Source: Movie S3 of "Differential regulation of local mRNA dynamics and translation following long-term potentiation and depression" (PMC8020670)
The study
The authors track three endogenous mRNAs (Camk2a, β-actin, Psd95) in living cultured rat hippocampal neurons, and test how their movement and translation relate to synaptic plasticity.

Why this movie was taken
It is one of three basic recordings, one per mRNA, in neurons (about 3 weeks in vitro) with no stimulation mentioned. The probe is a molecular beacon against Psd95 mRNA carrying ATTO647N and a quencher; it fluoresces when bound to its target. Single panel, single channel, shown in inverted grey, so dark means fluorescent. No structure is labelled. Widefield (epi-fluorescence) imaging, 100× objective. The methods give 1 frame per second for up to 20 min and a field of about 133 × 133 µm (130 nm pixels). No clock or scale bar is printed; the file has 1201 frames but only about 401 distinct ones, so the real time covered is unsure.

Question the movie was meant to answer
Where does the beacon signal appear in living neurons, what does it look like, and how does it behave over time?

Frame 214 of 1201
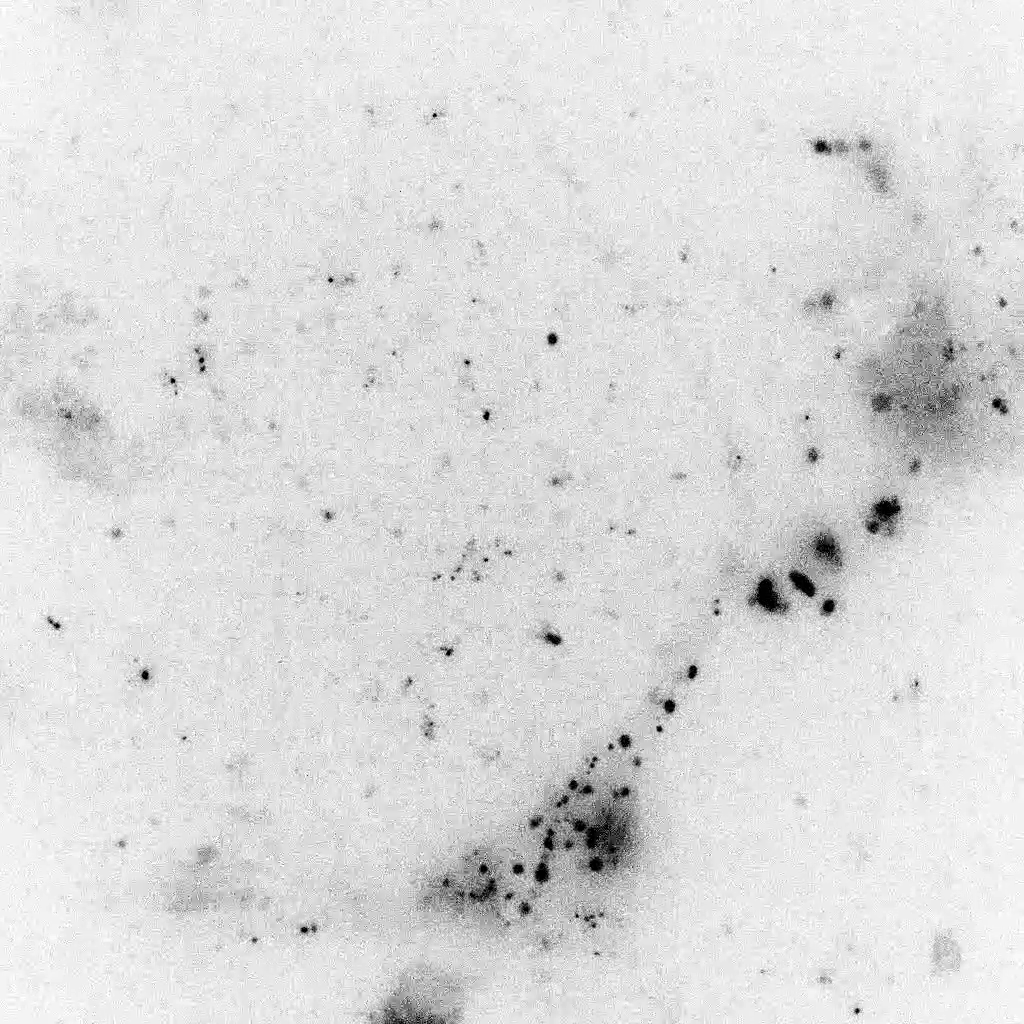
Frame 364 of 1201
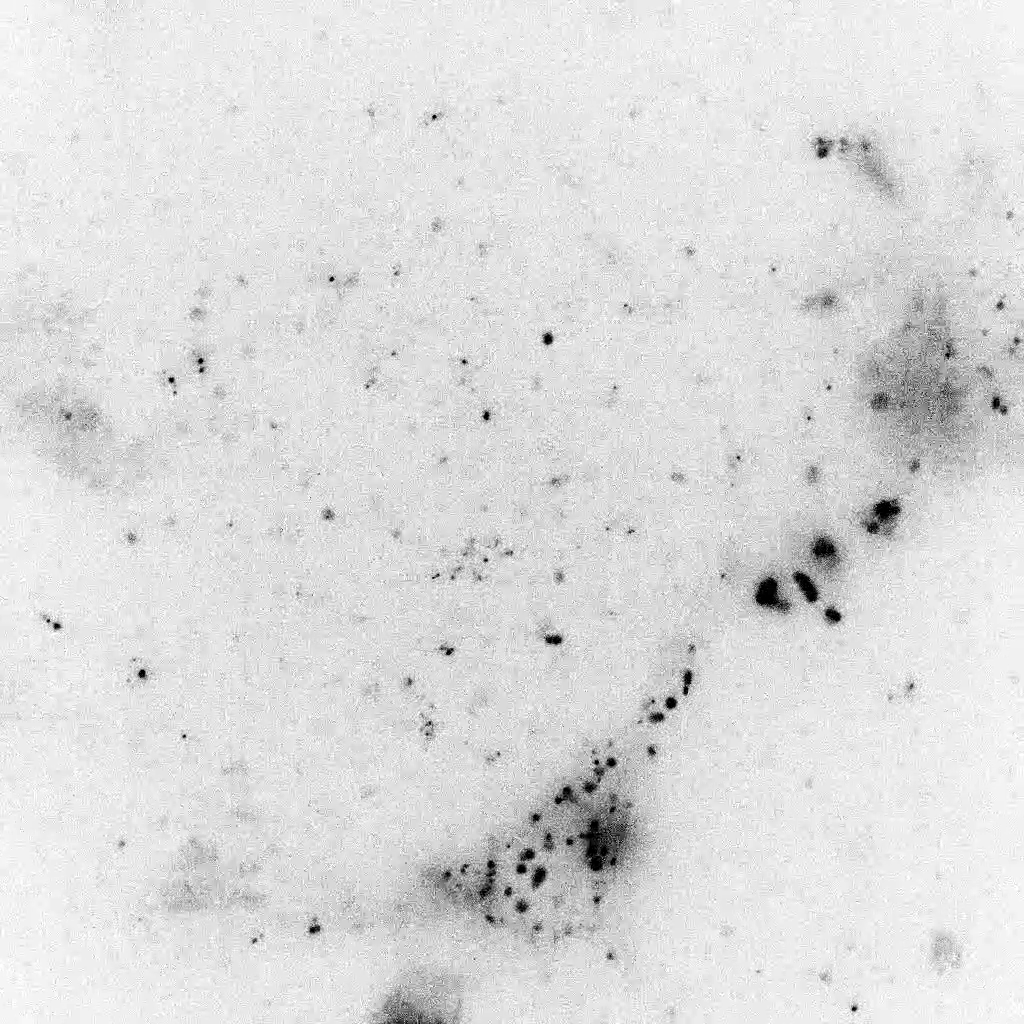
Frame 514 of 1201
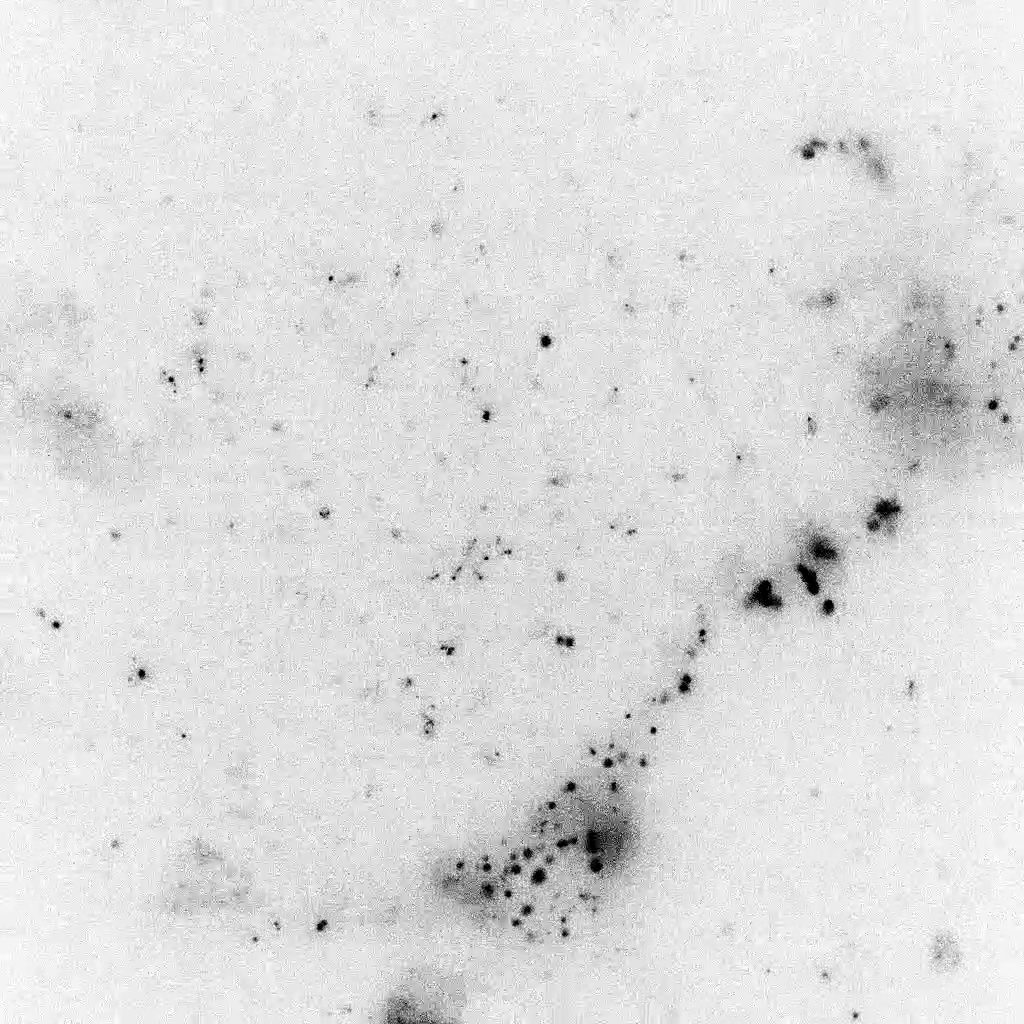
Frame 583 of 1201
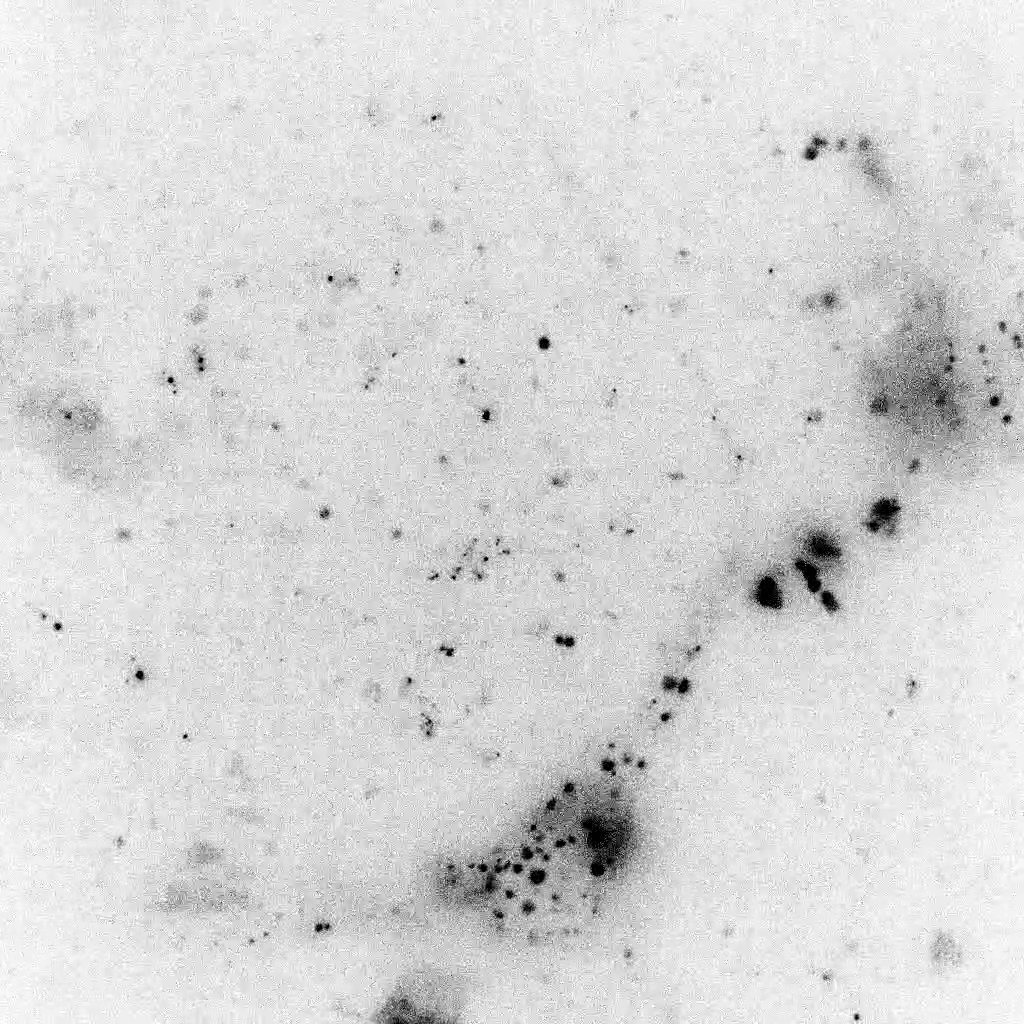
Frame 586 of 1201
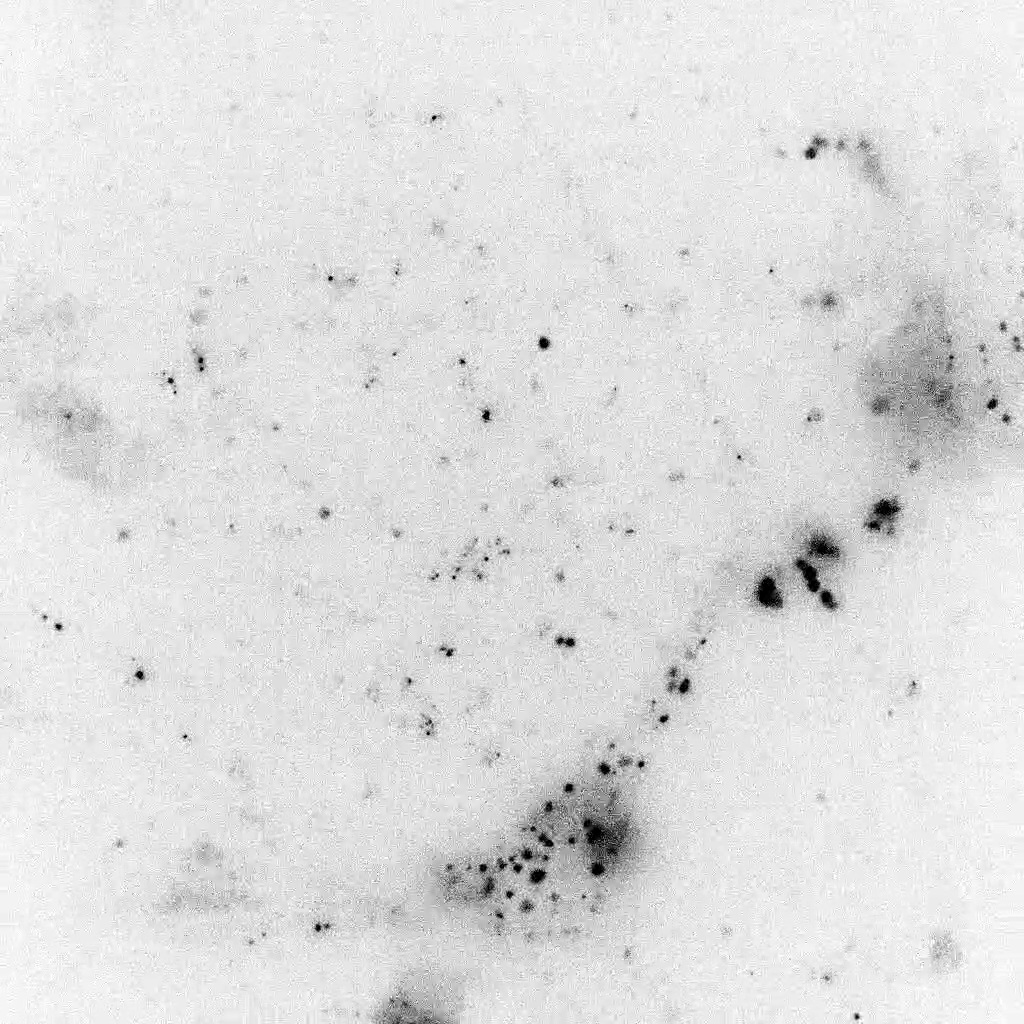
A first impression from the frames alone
The middle clump becomes a chain lying across the dendrite axis, so it may not belong to that dendrite. Seen: a rounded body (1-103) is a short rod by 138. It lines up with a separate lower body from about 514, forms an almost continuous straight rod of roughly 6-7 µm at 789, then is beaded again by 823-858. The rod runs roughly perpendicular to the row of clumps and to the puncta-lined dendrite. Inference: a transverse chain that long is wider than a typical thin dendrite, so these bodies may lie in a crossing neurite, a branch, a glial process or another cell. The notes assumed a dendritic depot. Alternatively, the dendrite is wide or swollen here.

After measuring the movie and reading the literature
Reshaping probe clumps probably sit beside the dendrite
In one movie meant to show messenger RNA in a neuron, the largest, rearranging bright clumps probably sit beside the dendrite in another process or cell, so they are a doubtful example of a dendritic RNA store, although no cell marker was used to prove it.

The test that would settle this, a cell fill with neuron and glia markers, cannot be run: the movie has one unlabelled channel. What follows concerns one clump group in one movie.

SEEN. A rounded middle body becomes a rod by frame 139, lines up with a lower body, and at 772-799 the pair measures as one object 7.2-7.6 um long; by 823 it is two pieces. It stays beaded and the display is saturated, so alignment is shown and fusion is not. Drift is about one pixel and the far-right clump barely changes.

The first reader's geometry is weak: the rod is perpendicular to the clump row but only about 52 degrees from the dendrite, and the proximal dendrite is itself 4.5-6 um wide. A map of moving puncta is a better test. It shows the dendrite turning upward, left of the clumps, with separate trails reaching the group from above and below. In a corridor test, 0 puncta completed the gap from dendrite to left clump in 401 decoded frames; the fourth fifth of the corridor held a spot in 1 frame. The same test showed one run into the group from below, one out-and-back excursion there, and one clear passage along the dendrite's bend. One body also arrived from above, blurring as it came.

AGAINST. The gap is only about 0.6 um at one level, and the left clump's edge came within 16 pixels of the dendrite axis. Puncta are sparse at the bend and none of 818 linked tracks passes it. That linking also missed exchanges visible by eye, so it supports neither side. One faint protrusion appeared on the dendrite side at 1054-1078. Each side trail rests on one or two particles, and the corridor test is poor for blurred bodies.

INFERRED. At about 0.7 the clumps lie outside this dendrite; a swollen branch keeps about 0.25. Neuron versus glia, and vesicle identity, are untested.

The nearest known statement is in the source paper: long incubation leads to beacon aggregation in vesicular structures. Its figures plot small puncta and motility, not these clumps, and tracking used one hand-drawn dendrite per neuron, so no effect on its statistics is shown. Eight of nine clumps measured in other movies kept their shape, so rearrangement is not general. What is new is small: one rearranging group that should not be read as a dendritic Psd95 depot without a cell fill.

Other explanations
1. Short swollen branch of the same dendrite (about 0.25). For: small gap, faint haze between them, dendrite narrows and puncta thin out here. Against: 0 complete gap crossings. 2. Axon or dendrite of the upper-right neuron (about 0.3, within the 0.7). For: a faint trail from the far-right clump runs towards that cell. Against: nothing joins it to the rod. 3. Glia, microglia or other small cell (about 0.35, within the 0.7). For: trails from several sides meet at a thick group. Against: no marker, no nucleus seen. 4. Extracellular transfection aggregate. For: static clumps in S1 and S4. Against: these remodel and exchange particles. 5. Overlap in projection plus display saturation makes the 790 rod look continuous; likely in part, as beads persist. 6. Drift or focus shift: drift up to 1 px and the far-right clump stays at 0.95.

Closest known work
Nearest opened: PMC8020670, the source: says beacons aggregate in vesicular structures after more than 12 h; what is left as new is one group, apparently beside the dendrite, that rearranges into a beaded chain. PMC8666849 (opened, passages): lipid-delivered mRNA accumulates in large endosomes; trapped nucleic acid too, but other cargo and non-neuronal cells. PMC5431543 (opened, passages): beacon false positives, mainly nuclear; no vesicle chains. Abstract only, leads: PMC8610720 (oligonucleotides reaching lysosomes), PMC10621996 (dynamic tubular lysosomes), PMC9674339 (microglial branches and engulfment).

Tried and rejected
Rod perpendicular to the dendrite: about 52 deg, rejected. Smooth fusion: not shown, display saturated. Drift: rejected. Width argument: not decisive, the proximal dendrite trail is itself about 35-45 px wide at y=600-640. Automatic linking as a test of exchange: failed its positive control, not used. Remodelling as a general property of beacon clumps: not seen in 8 of 9 other clumps. Searches for glial uptake of beacon in hippocampal culture gave no direct match.

